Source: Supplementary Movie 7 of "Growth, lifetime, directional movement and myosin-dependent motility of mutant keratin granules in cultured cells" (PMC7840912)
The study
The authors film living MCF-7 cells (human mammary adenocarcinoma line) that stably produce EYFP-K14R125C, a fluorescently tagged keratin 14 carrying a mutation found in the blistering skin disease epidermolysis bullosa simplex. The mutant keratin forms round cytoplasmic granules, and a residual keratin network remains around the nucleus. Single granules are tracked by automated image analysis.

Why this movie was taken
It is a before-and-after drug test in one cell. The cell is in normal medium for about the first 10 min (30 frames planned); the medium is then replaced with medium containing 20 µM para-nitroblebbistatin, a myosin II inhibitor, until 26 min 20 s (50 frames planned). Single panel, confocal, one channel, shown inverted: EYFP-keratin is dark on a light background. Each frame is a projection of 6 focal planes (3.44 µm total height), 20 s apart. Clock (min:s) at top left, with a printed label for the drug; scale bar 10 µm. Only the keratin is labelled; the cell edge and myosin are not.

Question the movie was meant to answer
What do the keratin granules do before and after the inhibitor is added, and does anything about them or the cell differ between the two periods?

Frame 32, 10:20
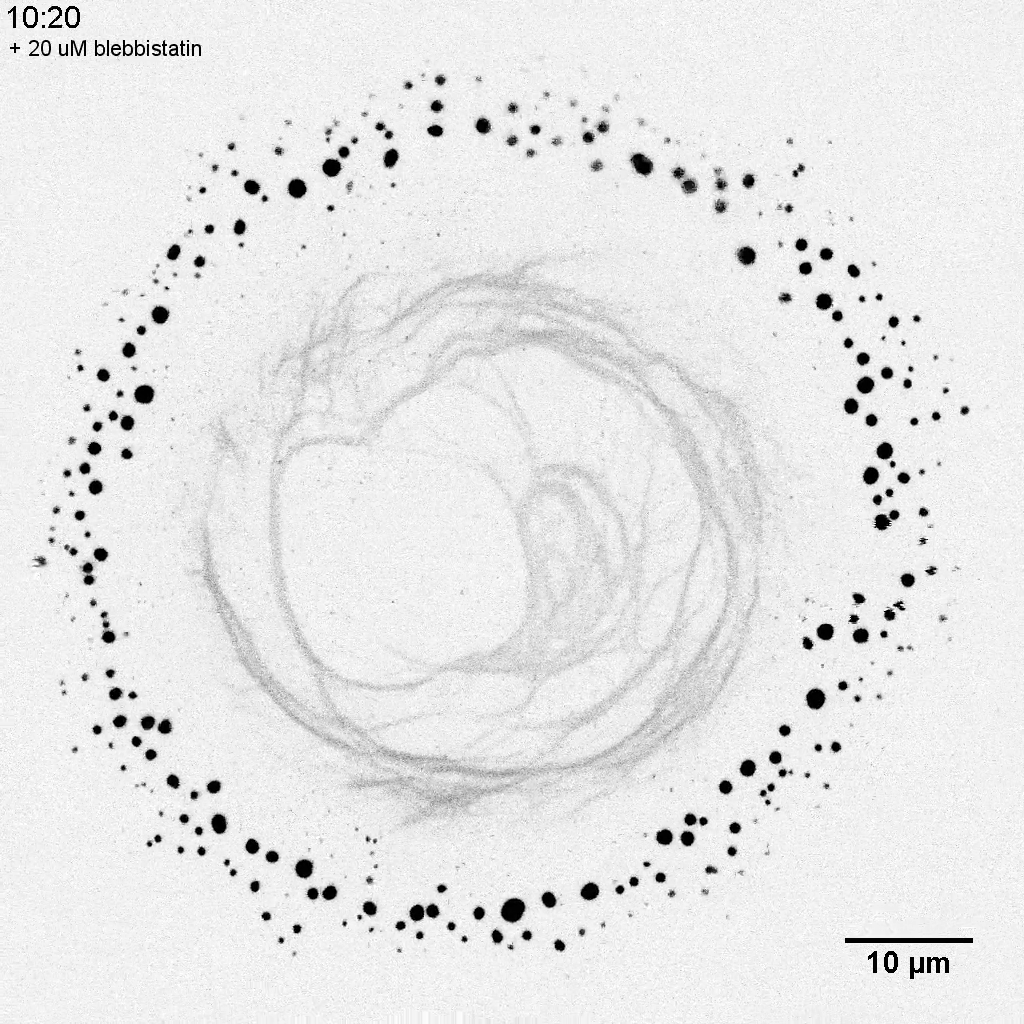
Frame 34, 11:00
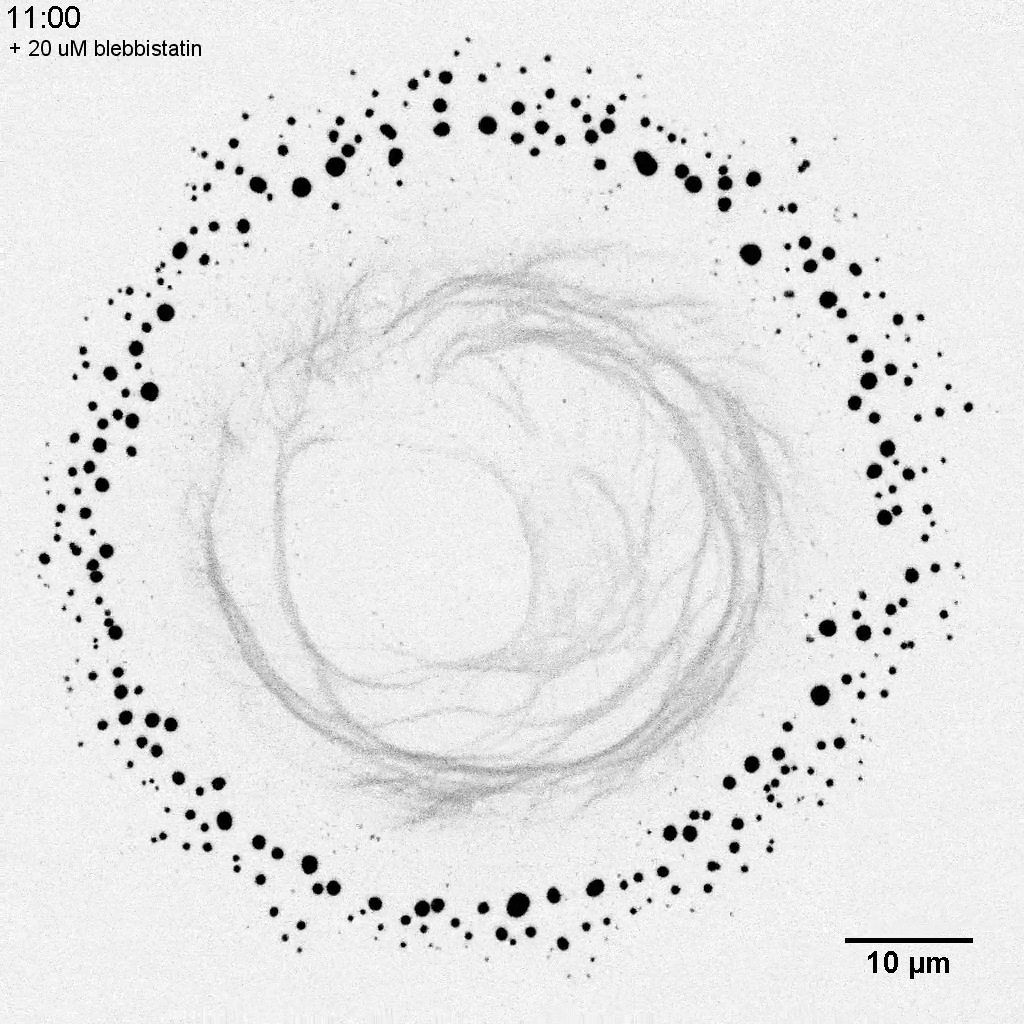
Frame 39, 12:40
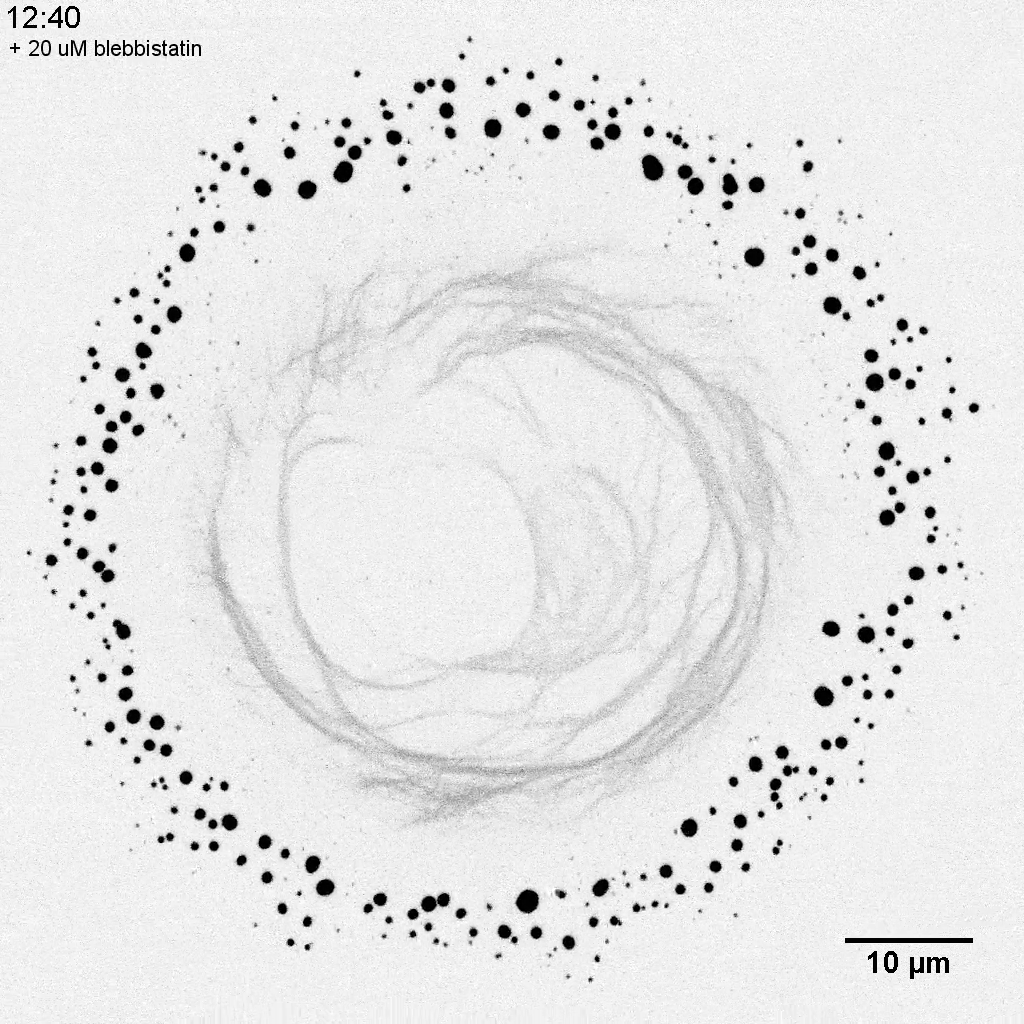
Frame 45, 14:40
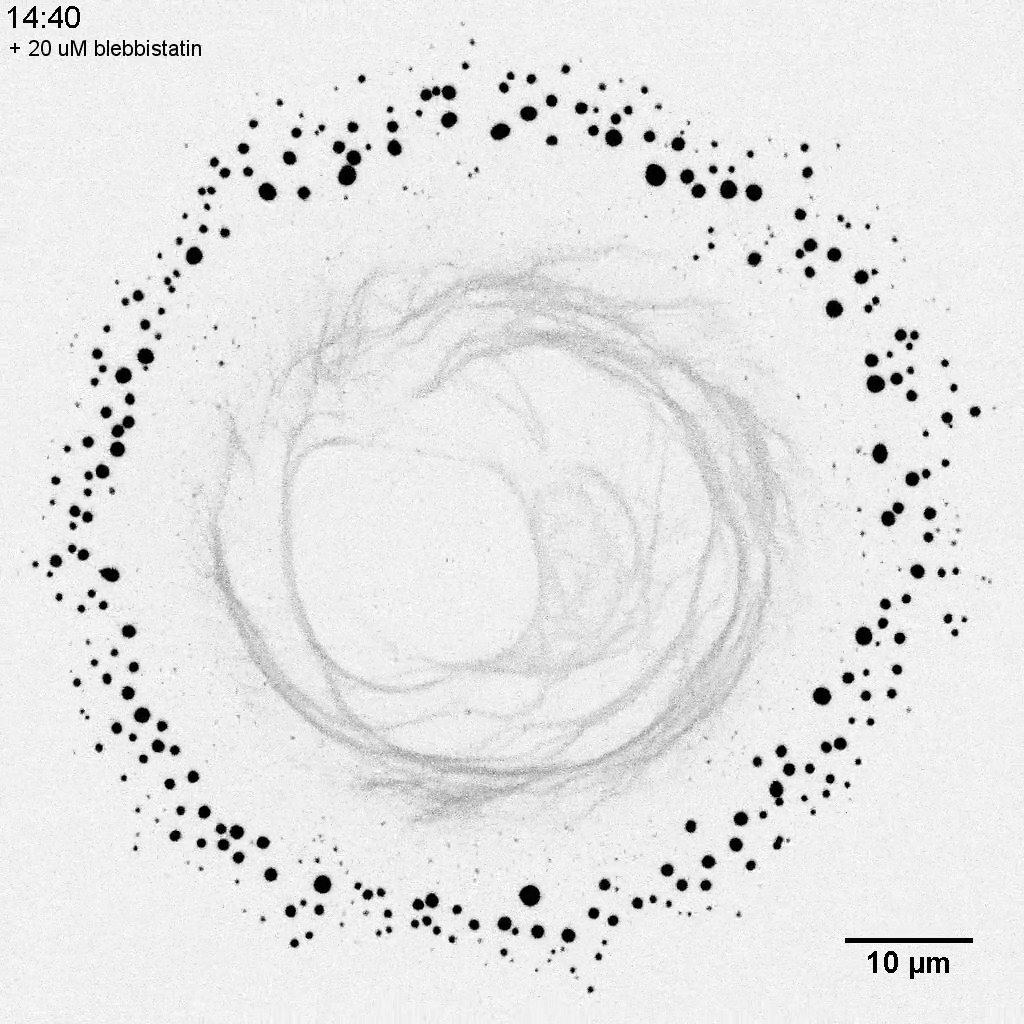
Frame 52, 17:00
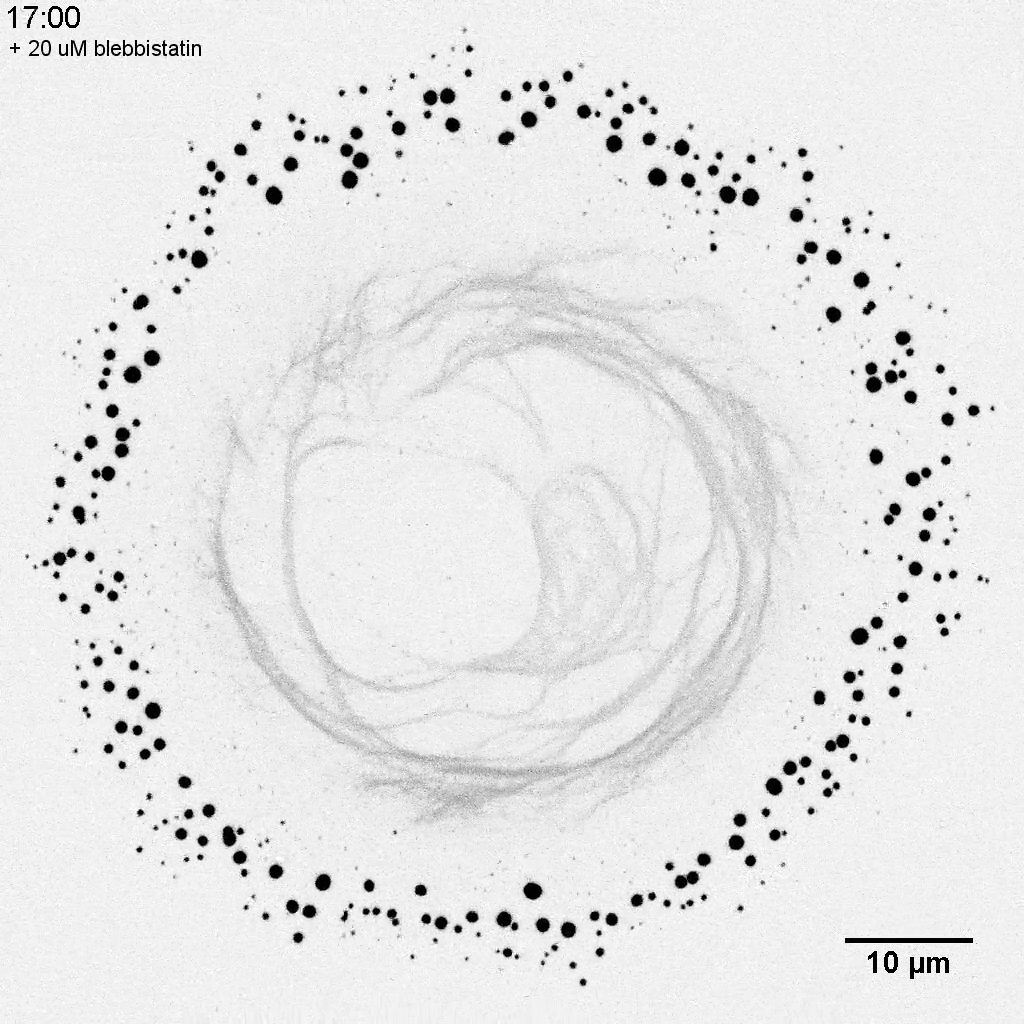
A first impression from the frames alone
The dissolution front moves outward by the distance granules fail to travel, as if each granule carries a clock. Frames and notes: inward speed drops from about 0.29 to about 0.15 µm/min, and the inner rim retreats by about 1 µm at 17:00, 1.4 µm at 19:40 and 2 µm at 26:20. The accumulated travel deficit at those times is about 0.9, 1.3 and 2.2 µm, so it matches the retreat at three times and not only at the end. The outer margin creeps only about 0.5 µm, and dissolution frequency falls little. Inference: dissolution is set mainly by granule age (progressive modification or internal ageing), not by a fixed distance from the nucleus. The retreat has not clearly levelled off by the end, so the lifetime would have to be about as long as the treatment or longer. At the baseline speed, a belt several µm wide makes that plausible. The alternative is a dissolving zone that itself moves outward as the cell relaxes.

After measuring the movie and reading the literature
Granule-dissolving line shifts outward; age clock not supported
When myosin is blocked in one cell, mutant keratin granules slow down and the line where they dissolve moves outward by about the lost travel, but that match is close to bookkeeping, fails in another treated cell, and in one untreated cell granules begin to dissolve mainly by place rather than age, although tests based on speed were mixed.

Mutant keratin granules appear near the cell edge, ride inward, grow, and dissolve at an inner rim. The first reader saw this rim move outward after blebbistatin by the distance that slowed granules fail to travel, and inferred a clock in each granule.

What limits the answer comes first. There is no vehicle or washout movie, Movie 7 has no edge or height marker, complete lives are available in one untreated cell, and tests that use speed gave mixed results.

The observation holds in Movie 7 (1 cell). Granules slow from about 0.28 to 0.15 µm/min; the rim retreats 0.89, 1.17 and 1.86 µm against deficits of 0.87, 1.31 and 2.02 µm. Yet the rim was already moving out before the drug, the change in its slope just includes zero, and with that drift removed the final retreat is 0.75 µm. A rough match is also expected by bookkeeping, because rim velocity is removal speed minus inward speed.

The match fails in 2 of 2 other drug movies, one of them weak. In Movie 9 it holds to about 13 min; then granules regain full speed while the rim goes on to 5.49 µm against a deficit of 1.14 µm, as the cell spreads. In Movie 10 the rim barely moves after exchange, with poor registration.

The age test favours place on birth position: in Movie 1 (154 lives) onset of shrinkage hardly depends on birth radius (0.07 ± 0.06; clock null 0.83) and age rises about 2 min per µm. Position predicts onset better than age there and in treated Movie 7 (27-31 events). Size predicts best of all in Movie 1. Speed speaks less clearly: age hardly falls with faster flow, between sectors distance rises with speed, and within sectors the coefficients lie between clock and zone. Treated Movie 7 is intermediate too (slope 0.77; simulated clock 1.00, moving zone 0.37). A pure clock and a zone fixed in the cell both fit poorly; a movable zone with some effect of size or time fits best.

The source paper already says that disassembly is limited to a transition zone and that blebbistatin flattens cells and moves granules outward. It does not plot the rim or test age against place. Keratin turnover models also localise disassembly. That the zone moves because the cortex relaxes is inference; that it moves separately from granule speed is seen in 1 of 3 treated cells.

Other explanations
1. Pure age clock (about 8%). For: raw match in Movie 7. In Movie 1 age at onset is unrelated to log early speed (0.08 ± 0.08; clock 0, zone -1) and log distance rises with it (0.74 ± 0.08; clock 1); between 16 sectors, faster flow goes with longer distance (9.0, p 0.035) and not with age (-1.7, p 0.84), although birth radius also varies with sector speed. Against: points 1-4 of the best explanation; a rough 15-25 min fixed-lifetime forward estimate does not follow the Movie 9 rim. 2. Mixed control by place plus time (or something that accrues with time) (about 25%). For: within sectors and at equal birth radius, neighbour speed gives an age coefficient of -11.6 ± 6.9 (clock 0, zone -33) and an onset-radius coefficient of -6.5 ± 1.8 (zone 0, clock -13); own early speed gives -10.1 ± 2.1 and -2.8 ± 0.6. These lie between the two pure models; noise in speed shrinks both. Treated Movie 7 is also intermediate. Against: no positive age effect in the hazards once position is included. 3. Size trigger (about 5% alone; likely a modifier). Size is the best single predictor in Movie 1 (-806.5, better than position -823.6; both -791.6) but weak in treated Movie 7 (-148.4 vs position -138.9). Onset is defined as peak signal, so size is partly circular. 4. Artefact of focus, bleaching or drift (about 2%): disturbance limited to frames 31-32; detected area falls about 14% gradually. 5. Medium exchange itself or continuing pre-drug drift: not excluded for the cause of the extra retreat; the paper's DMSO data cover speed, not rim position. Separate from all of these, rim velocity equals removal speed minus inward speed, so an approximate match is expected under any mechanism with fairly steady removal.

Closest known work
Nearest: PMC7840912 (source, opened). Same: a positional disassembly zone and outward relocation of granules with blebbistatin. Left as new: only the rim time course, the failed deficit rule and an age-against-place test in one untreated cell with mixed speed results. PMC4379186 (opened, passages): models of normal keratin turnover compare constant with spatially localised disassembly; same idea of place, but no single granules or myosin drug. PMC7177522 (opened, passages): K14 R125P particle model in which particles disassemble as they move inward; reaction rates, no age clock and no myosin drug. Search results only, not opened: PMC4805305, PMC7067805, PMC3396643. Seven searches returned no paper proposing or testing an age clock for keratin granules; open-access titles and abstracts only.

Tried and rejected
Normalised phase correlation (jumpy) and a failed option were replaced by plain cross-correlation. A hazard model that included central blinking specks gave slopes of 0.33-0.39 untreated and about 0.8 treated; replaced by belt-only births, which changed the untreated slope to 0.07 but left the treated one at 0.77. My first draft set the speed regressions aside as confounded; re-run with neighbours' speed and sector centring they remain intermediate between clock and zone, so the confidence in a pure zone was lowered. Sector correlations in Movie 7 were uninformative. Movie 10 registration is weak. My first statement that all three movies contradict the clock was too broad.

